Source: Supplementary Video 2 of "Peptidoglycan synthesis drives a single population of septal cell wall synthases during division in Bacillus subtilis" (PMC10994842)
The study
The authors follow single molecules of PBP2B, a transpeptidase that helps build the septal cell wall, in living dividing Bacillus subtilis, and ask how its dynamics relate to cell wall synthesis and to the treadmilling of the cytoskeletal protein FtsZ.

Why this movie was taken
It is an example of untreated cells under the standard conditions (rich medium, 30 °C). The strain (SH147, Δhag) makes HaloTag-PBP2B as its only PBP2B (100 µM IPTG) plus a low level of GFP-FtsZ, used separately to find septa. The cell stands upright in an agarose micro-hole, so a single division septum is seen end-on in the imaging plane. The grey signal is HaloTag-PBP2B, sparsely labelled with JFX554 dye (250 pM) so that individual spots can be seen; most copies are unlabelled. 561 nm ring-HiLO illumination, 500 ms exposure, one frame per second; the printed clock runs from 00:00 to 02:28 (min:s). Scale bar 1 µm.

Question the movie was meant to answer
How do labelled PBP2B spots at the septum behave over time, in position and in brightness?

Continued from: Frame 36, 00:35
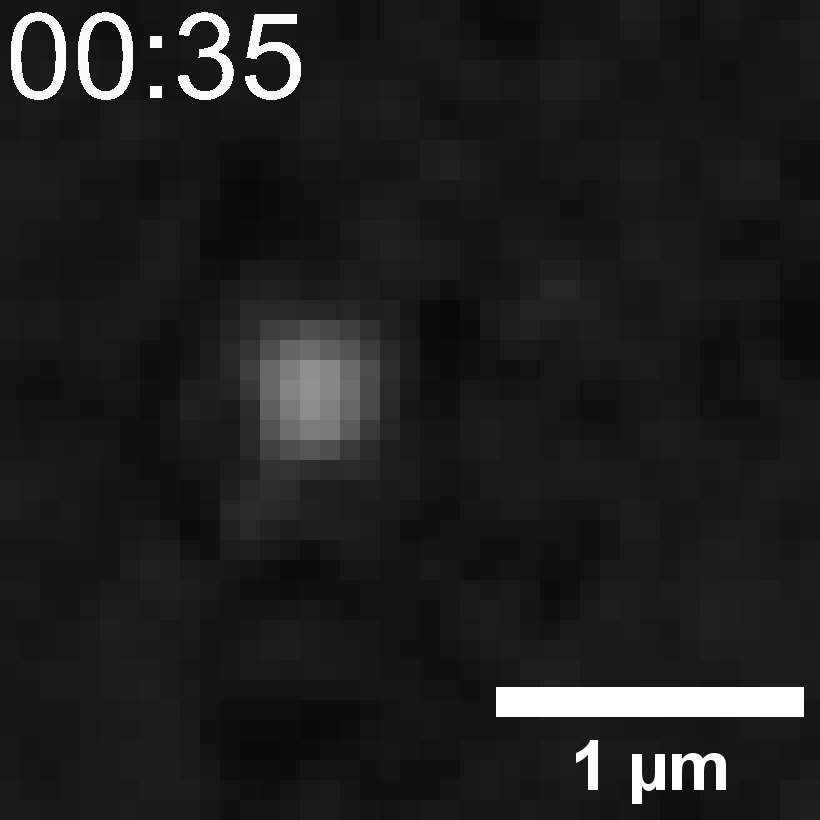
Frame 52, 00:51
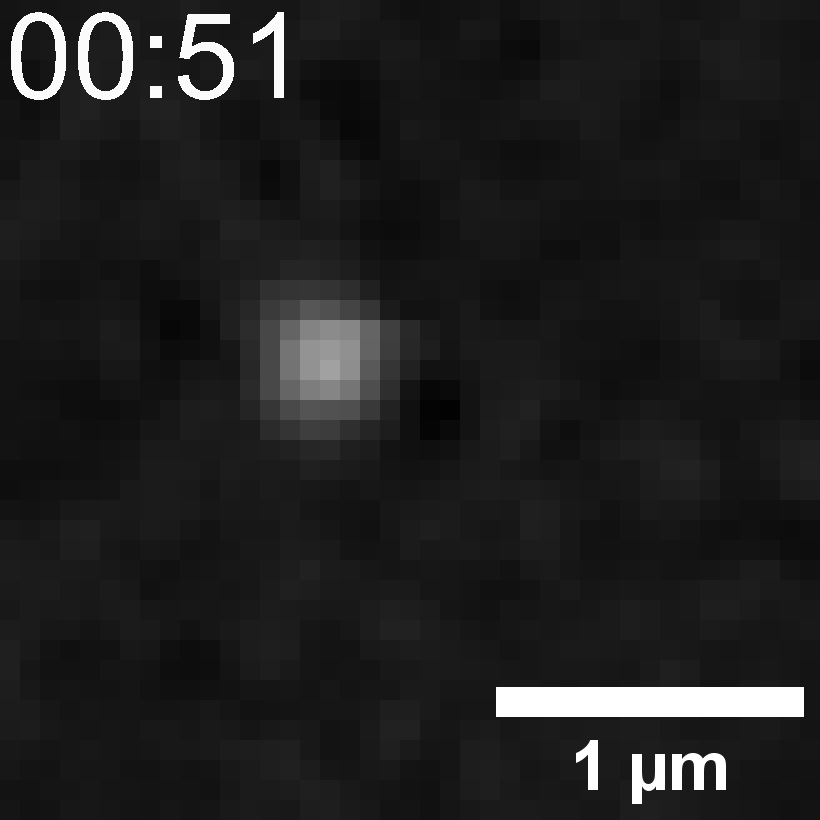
The labelled PBP2B, bound for at least 51 s, passes its starting point, pauses for about ten seconds and sets off again the same way. From 00:35 to 00:39 its centre moves another 60 nm, about 12 nm/s, extending the run that began with the reversal. From 00:39 to 00:48 it makes no net progress and varies by only about 10 nm around one position, a true pause by comparison with the runs on either side. It then shifts about 60 nm by 00:51, roughly 20 nm/s, in the same general direction. The division machinery therefore lets this PBP2B stop and resume without letting go of it. Whether this new movement lasts cannot be told from three seconds.

The spot broadens and its core dims slightly at 00:48, and it is bright and compact again by 00:51. That recovery rules out a lasting loss of dye or PBP2B there and suggests brief focus change or dye fluctuation.

At 00:43 a weak, elongated haze lies about 0.6–0.8 µm away, with none there by 00:46. It is probably another PBP2B diffusing in the membrane without being captured, though it barely exceeds background.

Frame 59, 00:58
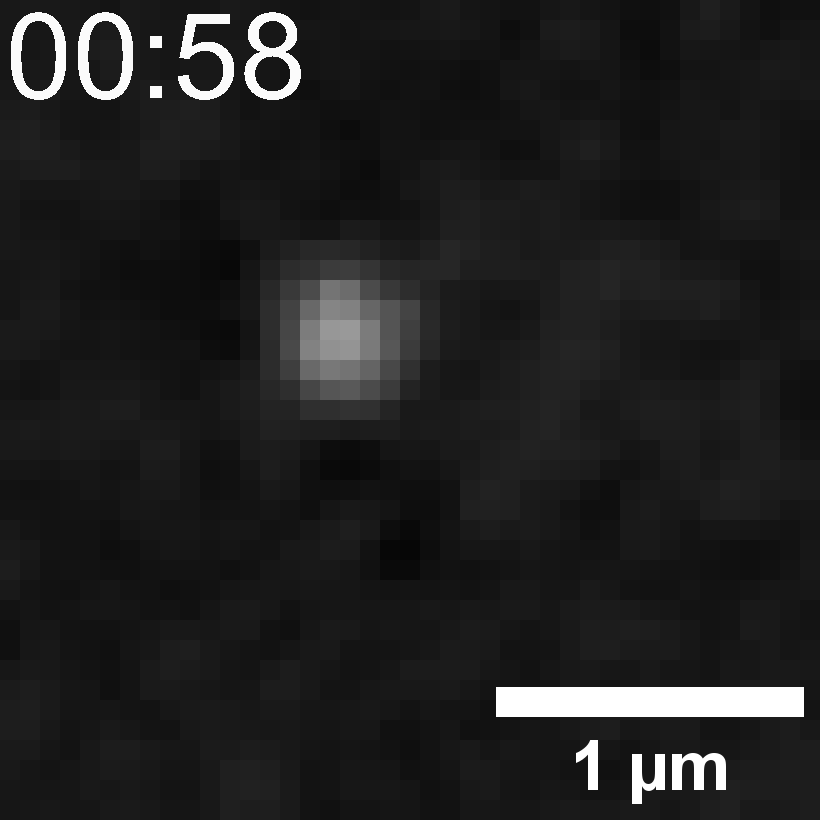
The labelled PBP2B, bound for at least 58 s, continues the run that began at 00:48–00:49. The compact spot moves about 95 nm in seven seconds, roughly 14 nm/s, mostly up to 00:56 and then hardly at all through 00:58. The average is slower than the jump before 00:51, so that rate was not sustained, but the movement itself was. Its heading also turns gradually during this interval, so the path bends as a septal ring does. A synthase running along the ring after a pause explains the curve simply; an immobile complex carried by cell movement would need the cell to swing along the same arc.

Brightness varies only modestly, with no step that would mark bleaching, release or capture of another labelled copy. A weak, broad arc across from the spot at 00:58 might be PBP2B diffusing in the membrane, but it barely exceeds background, so this is a guess.

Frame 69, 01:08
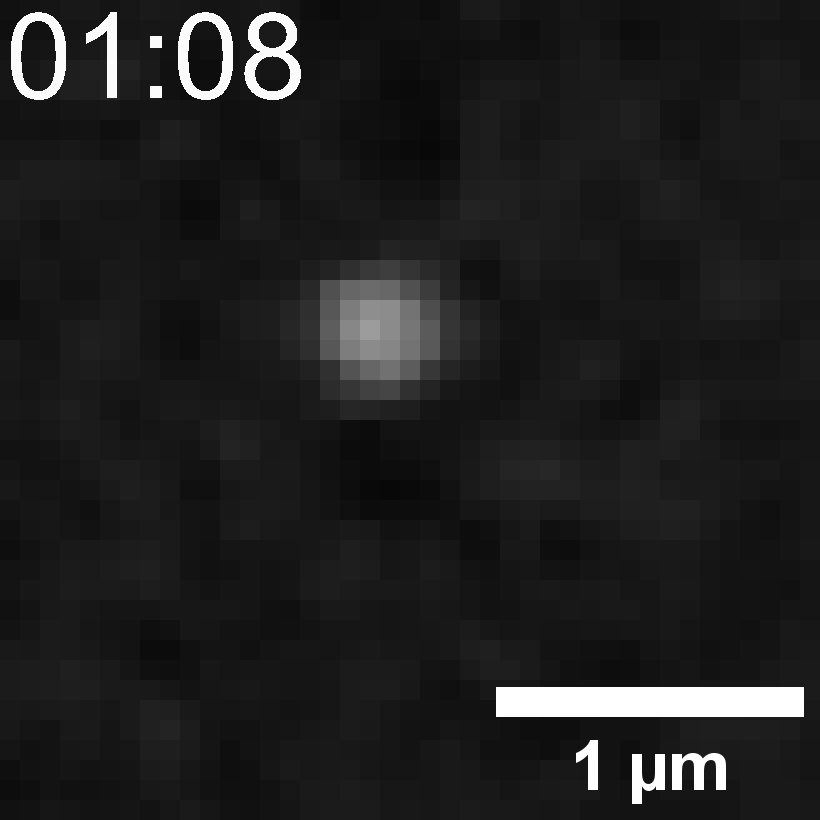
The labelled PBP2B keeps running along the septum, bound for at least 68 s, and its path curves further. Its spot travels about 120 nm in ten seconds. It moves slowly until 01:01, by about 25 nm, then averages about 14 nm/s in small, uneven steps with little backtracking. Its heading is now roughly at right angles to that at 00:51. The positions so far lie on an arc of about a quarter-micrometre radius, which is smaller than the outline of a whole cell. This PBP2B therefore probably travels on the inner edge of a septum that is already partly closed, although the ring itself is unlabelled. The frames cannot show whether wall synthesis or FtsZ treadmilling drives it, but simple drift of the upright cell does not explain such a turning path.

The spot becomes slightly dimmer and elongated at 01:05, then compact again by 01:08. No lasting drop or rise marks bleaching, release or a second copy joining.

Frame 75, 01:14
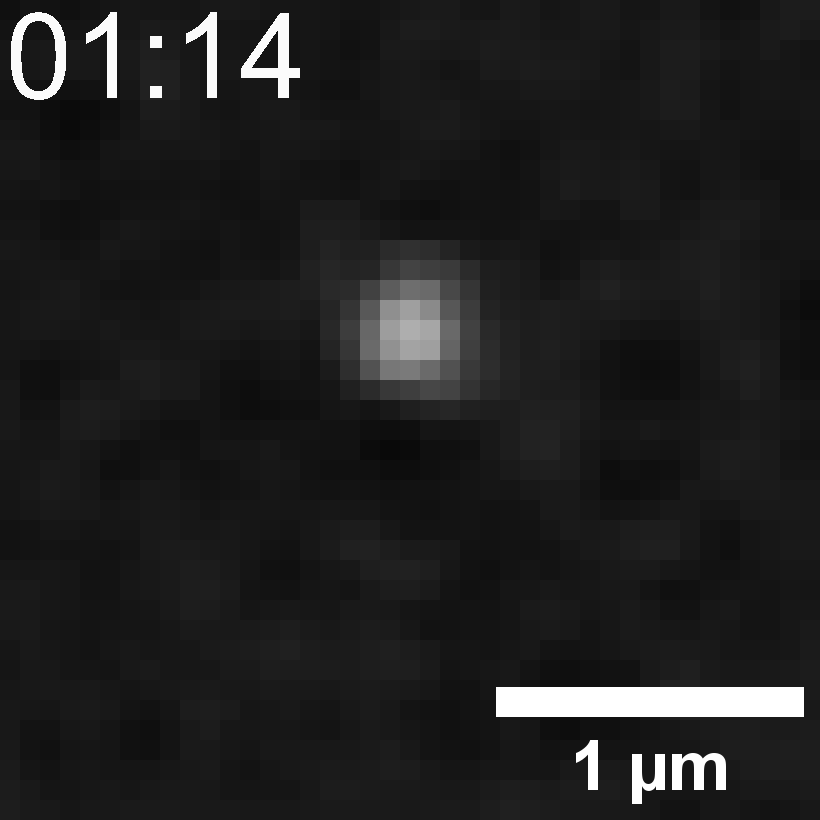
The labelled PBP2B keeps travelling while bound in the division machinery, now visible for 74 s. Its compact spot moves about 110 nm in six seconds, roughly 18 nm/s and slightly faster than before 01:08. Nearly every step runs the same way, with a slower stretch at 01:12 and a larger shift at 01:14. Sideways movement stays within about 25 nm.

Since the pause ended at 00:48–00:49 the synthase has gone about 350 nm along the arc in one direction, at 13–14 nm/s on average. Such a long one-way run strengthens the case for a processive synthase. FtsZ treadmilling in *B. subtilis* has a median of about 27–28 nm/s, with half the filaments between roughly 20 and 35 nm/s (PMC8079713), so PBP2B riding passively at the usual treadmilling speed fits less well than slower, synthesis-linked movement. In *E. coli*, synthases engaged in synthesis also move more slowly than those coupled to FtsZ (PMC9525312). The link to synthesis here is a guess, as FtsZ is not seen and the ranges overlap.

The core brightens modestly by 01:14 as the spot tightens, without a step that would mark capture or loss of a labelled copy.

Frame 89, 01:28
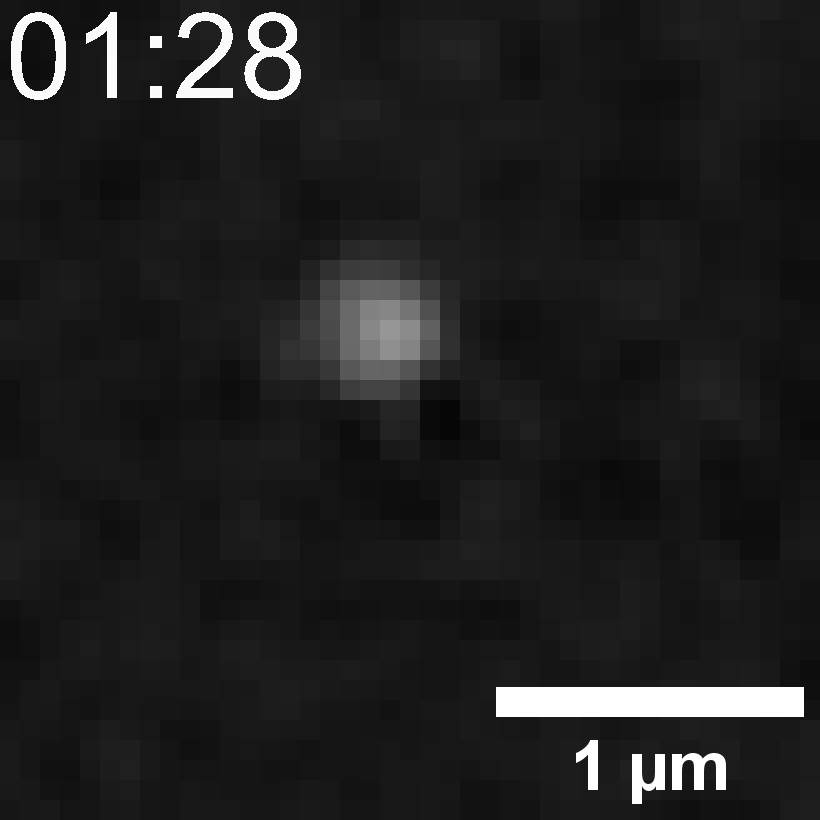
The labelled PBP2B, bound for at least 88 s, reverses direction a second time. It advances another 45–50 nm along the arc up to 01:17–01:18 and stops. It then heads back over the path it has just covered, by about 150 nm up to 01:28, with a brief rest at 01:22–01:25 in between. The return averages about 14 nm/s, the same pace as the outward run, and keeps within about 20 nm of the outward line. By 01:28 the spot lies about 100 nm behind its 01:14 position.

This repeats the turn at 00:17, again without any visible loss of binding, so reversal seems to be something this bound complex can do, not an accident of one moment. In *B. subtilis* side-wall synthesis, complexes also pause and reverse, which has been explained by a tug-of-war between oppositely directed synthases (PMC11208587). Whether that applies at the septum is a guess. The continuous run I described at 01:14 has ended, and a net displacement or mean speed would hide these phases.

The spot dims modestly by 01:19 and then holds level, too small a fall for loss of one of two copies; dye fluctuation or slight defocus is likelier. At 01:28 a faint extension on its leading side could be noise or, as a guess, another PBP2B diffusing past.

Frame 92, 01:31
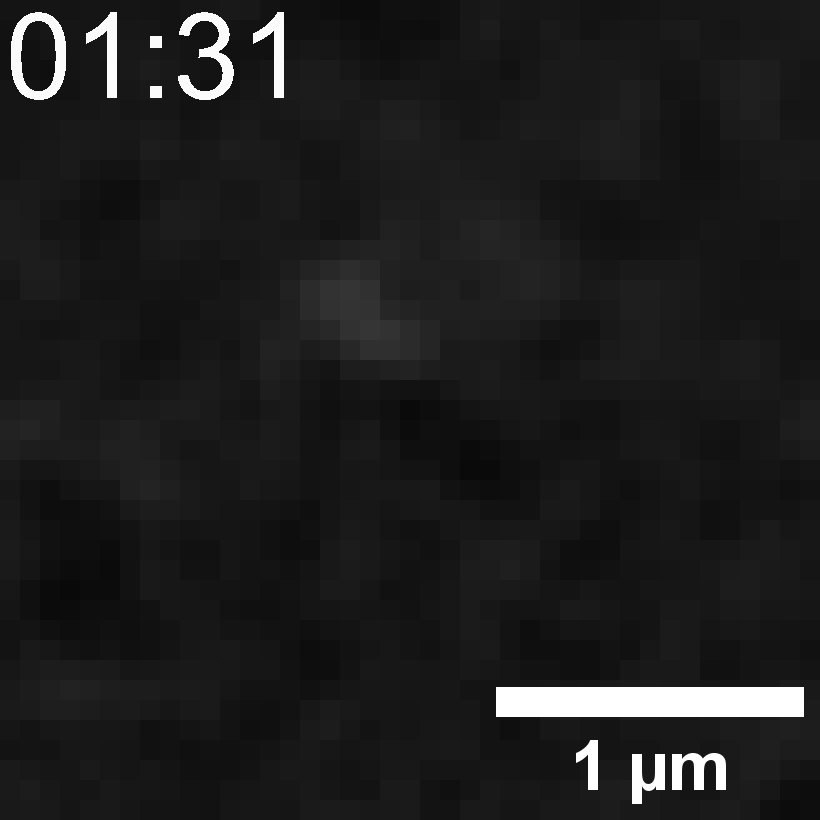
The labelled PBP2B that stayed bound for about 90 s now loses nearly all its signal, ending this track by bleaching, a dark state or release from the division machinery. The spot is still bright at 01:29, drops to roughly half by 01:30, and by 01:31 is a faint, elongated residue.

One dye switching off mid-exposure would give a single intermediate frame, yet two appear here. Possible explanations are two copies lost in succession, progressive dye dimming, or loss of focus. The residue stretches about 0.4 µm, less compact than a bound molecule, so a PBP2B just released and starting to diffuse is possible, but it is too weak to identify. If it only bleached, the synthase may still be working there unseen, making 90 s a minimum bound time.

The centre moves about 23 nm from 01:28 to 01:30, near 12 nm/s and still in the direction taken after the second reversal. The PBP2B was therefore still travelling when its signal failed, and no halt preceded the loss.

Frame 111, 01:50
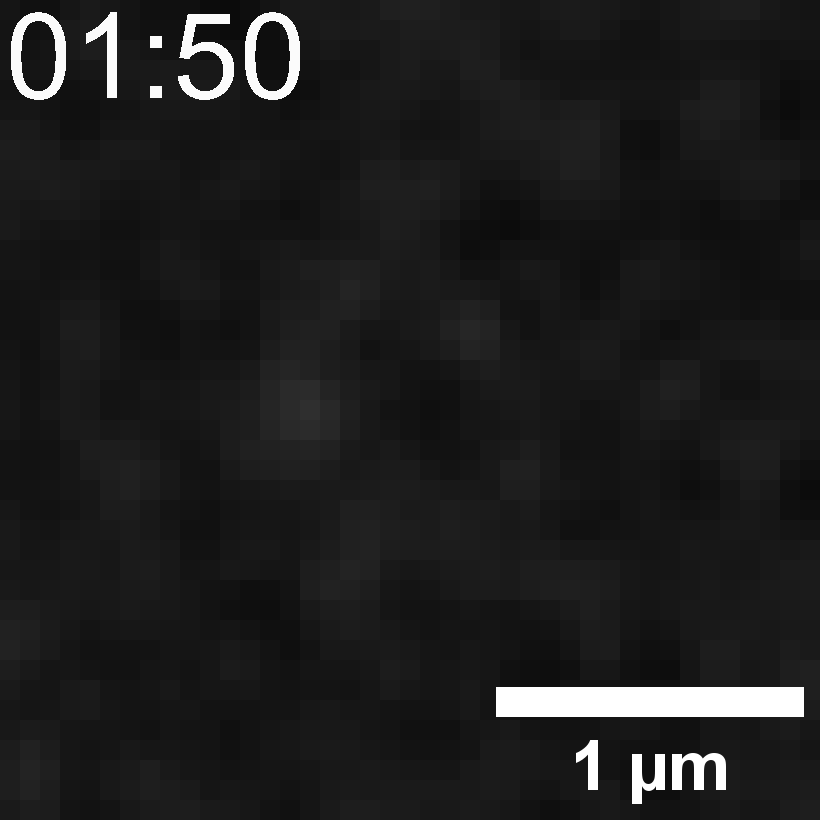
The septum now has no clearly bound labelled PBP2B. The elongated residue at the lost site is gone by 01:34, and no compact spot of the former brightness returns by 01:50. A brief blink is therefore unlikely, leaving bleaching, a long dark state or release. Without another bound spot as a reference, lasting defocus cannot be excluded either. The division machinery itself has not necessarily stopped, since most PBP2B is unlabelled.

Weak, broad patches keep appearing, mostly within about 0.4 µm of the lost site from 01:37 onward, with others roughly 0.6 µm across from them at 01:47 and 01:50. They reach less than a fifth of the bound spot's strength, little more than the strongest random patches outside the cell, so a single patch cannot be told from noise. Averaged over this interval, though, weak signal surrounds a darker centre. That suggests a little diffuse PBP2B in the membrane, or cell autofluorescence, instead of noise alone. The patch at 01:50 is the most compact, about 0.35 µm from the lost site. Brief binding there is only a guess, and linking these patches into slow travel along the ring is not justified.

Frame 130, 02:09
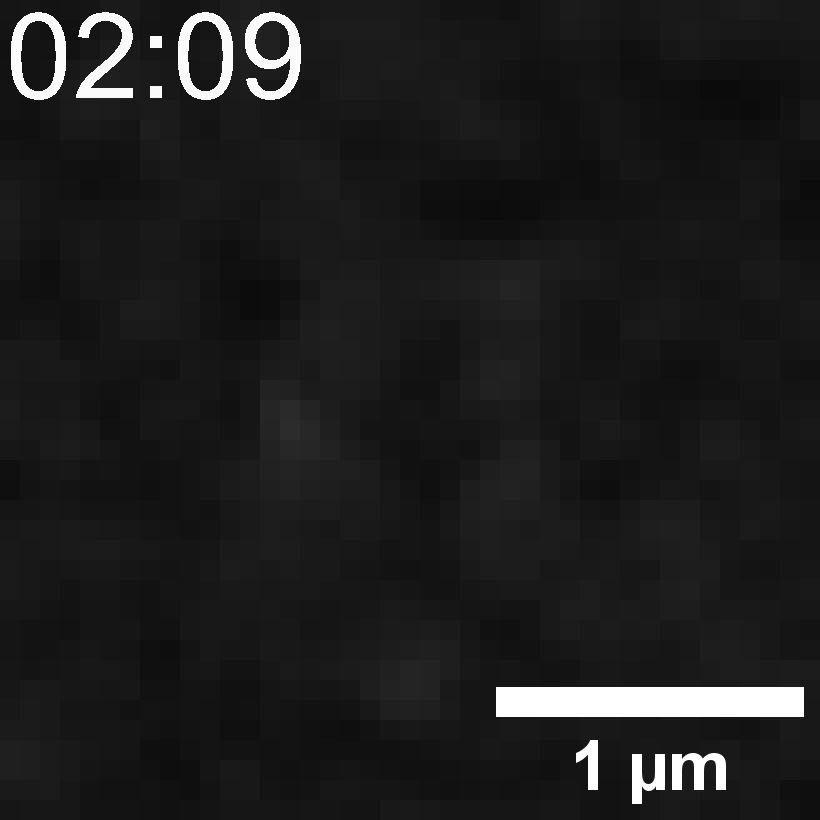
The septum still shows no labelled PBP2B stably bound in its division machinery, nearly 40 s after the long track ended. That makes a dark blink an even less likely cause of the loss, but does not separate bleaching from release. The brief binding I guessed at 01:50 gains no support, because that patch does not persist as a compact spot.

Weak signal keeps returning on the same side of the cell, mostly within about 0.2 µm of the 01:50 patch, but its centre shifts by roughly 0.4 µm between 01:53 and 01:56 and it spreads widely at 02:03. Such jumps are too fast for a synthase moving processively and fit PBP2B diffusing in the membrane. The repeated return to one side, however, is less expected of one freely roaming molecule; temporary confinement, out-of-focus PBP2B or cell autofluorescence could also explain it. Fainter patches about 0.7 µm across from it at 02:00 and 02:09 barely exceed noise.

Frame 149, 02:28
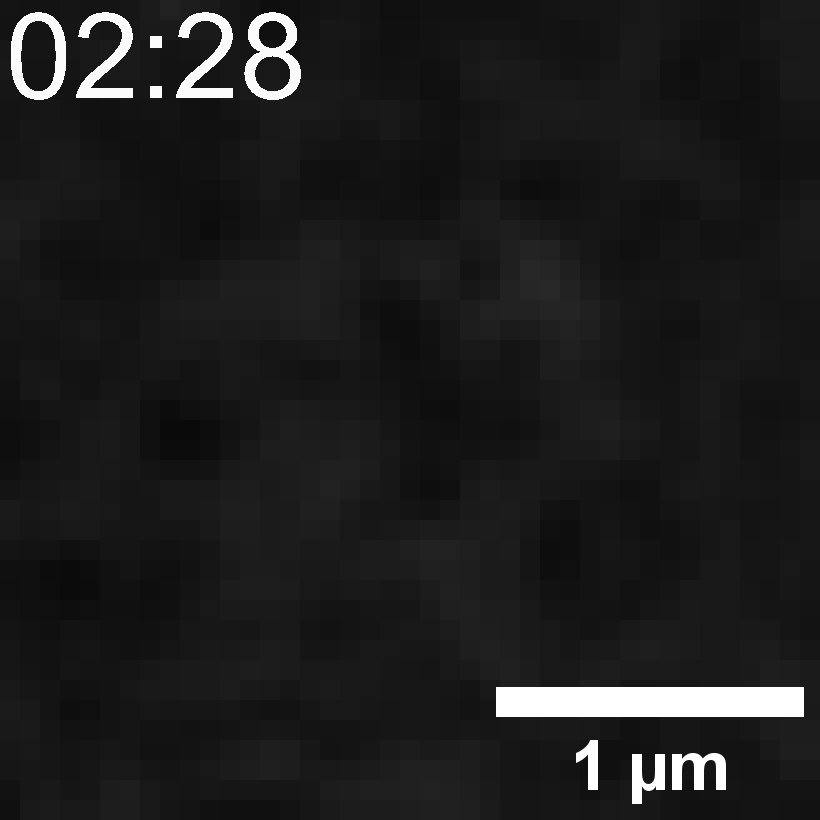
The septum ends the movie with no labelled PBP2B stably bound, almost a minute after the long track was lost. The signal stays near background throughout, so no new binding event can be claimed. Bleaching, release or lasting defocus remain possible, and unlabelled synthases may still be building the wall.

The faint signal spreads and changes shape rather than settling into a compact spot, but on average it stays on the same side of the cell as at 02:09, to within a second of the end. At 02:28 alone the brightest patch lies about 0.9 µm across from the 02:09 one, near where a fainter patch lay before. A single weak patch is no stronger than noise, so this need not be one PBP2B crossing the cell. So lasting a bias to one side suits cell autofluorescence or out-of-focus PBP2B better than one freely roaming molecule.

The firm evidence remains one labelled site bound for about 90 s. It ran along a curved path at about 12–14 nm/s, reversed twice, paused once for about ten seconds, and lost its signal abruptly. Synthesis-driven motion is a plausible explanation, but this movie alone cannot identify the driver.

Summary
The *B. subtilis* division machine builds its cross-wall inward, and PBP2B cross-links the new peptidoglycan. Sparse labelling shows only a few of its many copies. At 00:00 two sites held labelled PBP2B about 0.55 µm apart. The dimmer moved about 80 nm in four seconds, then vanished at 00:05. The brighter stayed bound for about 90 s and travelled along an arc of about 0.24 µm radius, probably the inner edge of a partly closed septum. It ran about 190 nm one way (00:00–00:16), reversed at about 00:17, and came back over the same line, passing its start by 00:35. It paused from 00:39 to 00:48 and ran on about 400 nm along the curve until 01:17. It reversed again at 01:18 and was travelling back when its signal failed at 01:30–01:31. Runs averaged 12–14 nm/s. Its light halved at 00:19–00:20, just after the first reversal, to about the level of the lost spot, so it probably began with two labelled copies. Weak, rapidly shifting signal at 00:20–00:25 suggests diffusing PBP2B. No stable labelled PBP2B followed through 02:28.

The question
In position, the long-lived spot moved processively, with two reversals and one pause of about ten seconds. Localisation scatter is about 6 nm, and the path is curved and retraced to within some tens of nanometres, so cell drift is an unlikely cause. In the study's penicillin G movie, bound spots stayed within about 50 nm for a minute or more. In brightness, signals fluctuated modestly and fell in abrupt steps: to background at 00:05, by half at 00:19–00:20, and to background at 01:30–01:31. Loss cannot be assigned to bleaching or release. The ring was unseen, so speeds along it are approximate. The runs are slower than typical FtsZ treadmilling (median 27–28 nm/s, PMC8079713) and close to septal synthases in *S. aureus* (about 15 nm/s, PMC10994846). That favours synthesis-linked motion, but one track cannot show how typical this is, or prove what drives it.

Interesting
1. The bound site reversed twice without letting go and ran at similar speeds both ways. Side-wall synthesis complexes in *B. subtilis* also reverse and pause, explained by a tug-of-war between opposed synthases (PMC11208587). Several synthases pulling in opposite directions could do the same here, or one might switch strands. The reversals are clear; the cause is a guess. Changing the PBP2B or FtsW level and counting reversals would test it.

2. Two labelled copies probably shared one site until 00:19, making the first run and its turn together despite sparse labelling. This could mean that several synthases travel in one complex, or just chance overlap. I am fairly confident of two copies, less so of a complex. Two-colour HaloTag labelling and bleaching-step counting, compared with chance overlap, would test it.

3. A diffusing signal lingered near the bound site at 00:23–00:25, mostly farther out than the bound spot's arc, and then faded without a lasting brightness rise there. It could be a failed capture, or the copy lost from the site. Confidence is low because the signal was weak. Faster imaging with brighter dyes, repeated after blocking PBP2B activity with penicillin G, could measure capture and release, with varied illumination to separate bleaching.

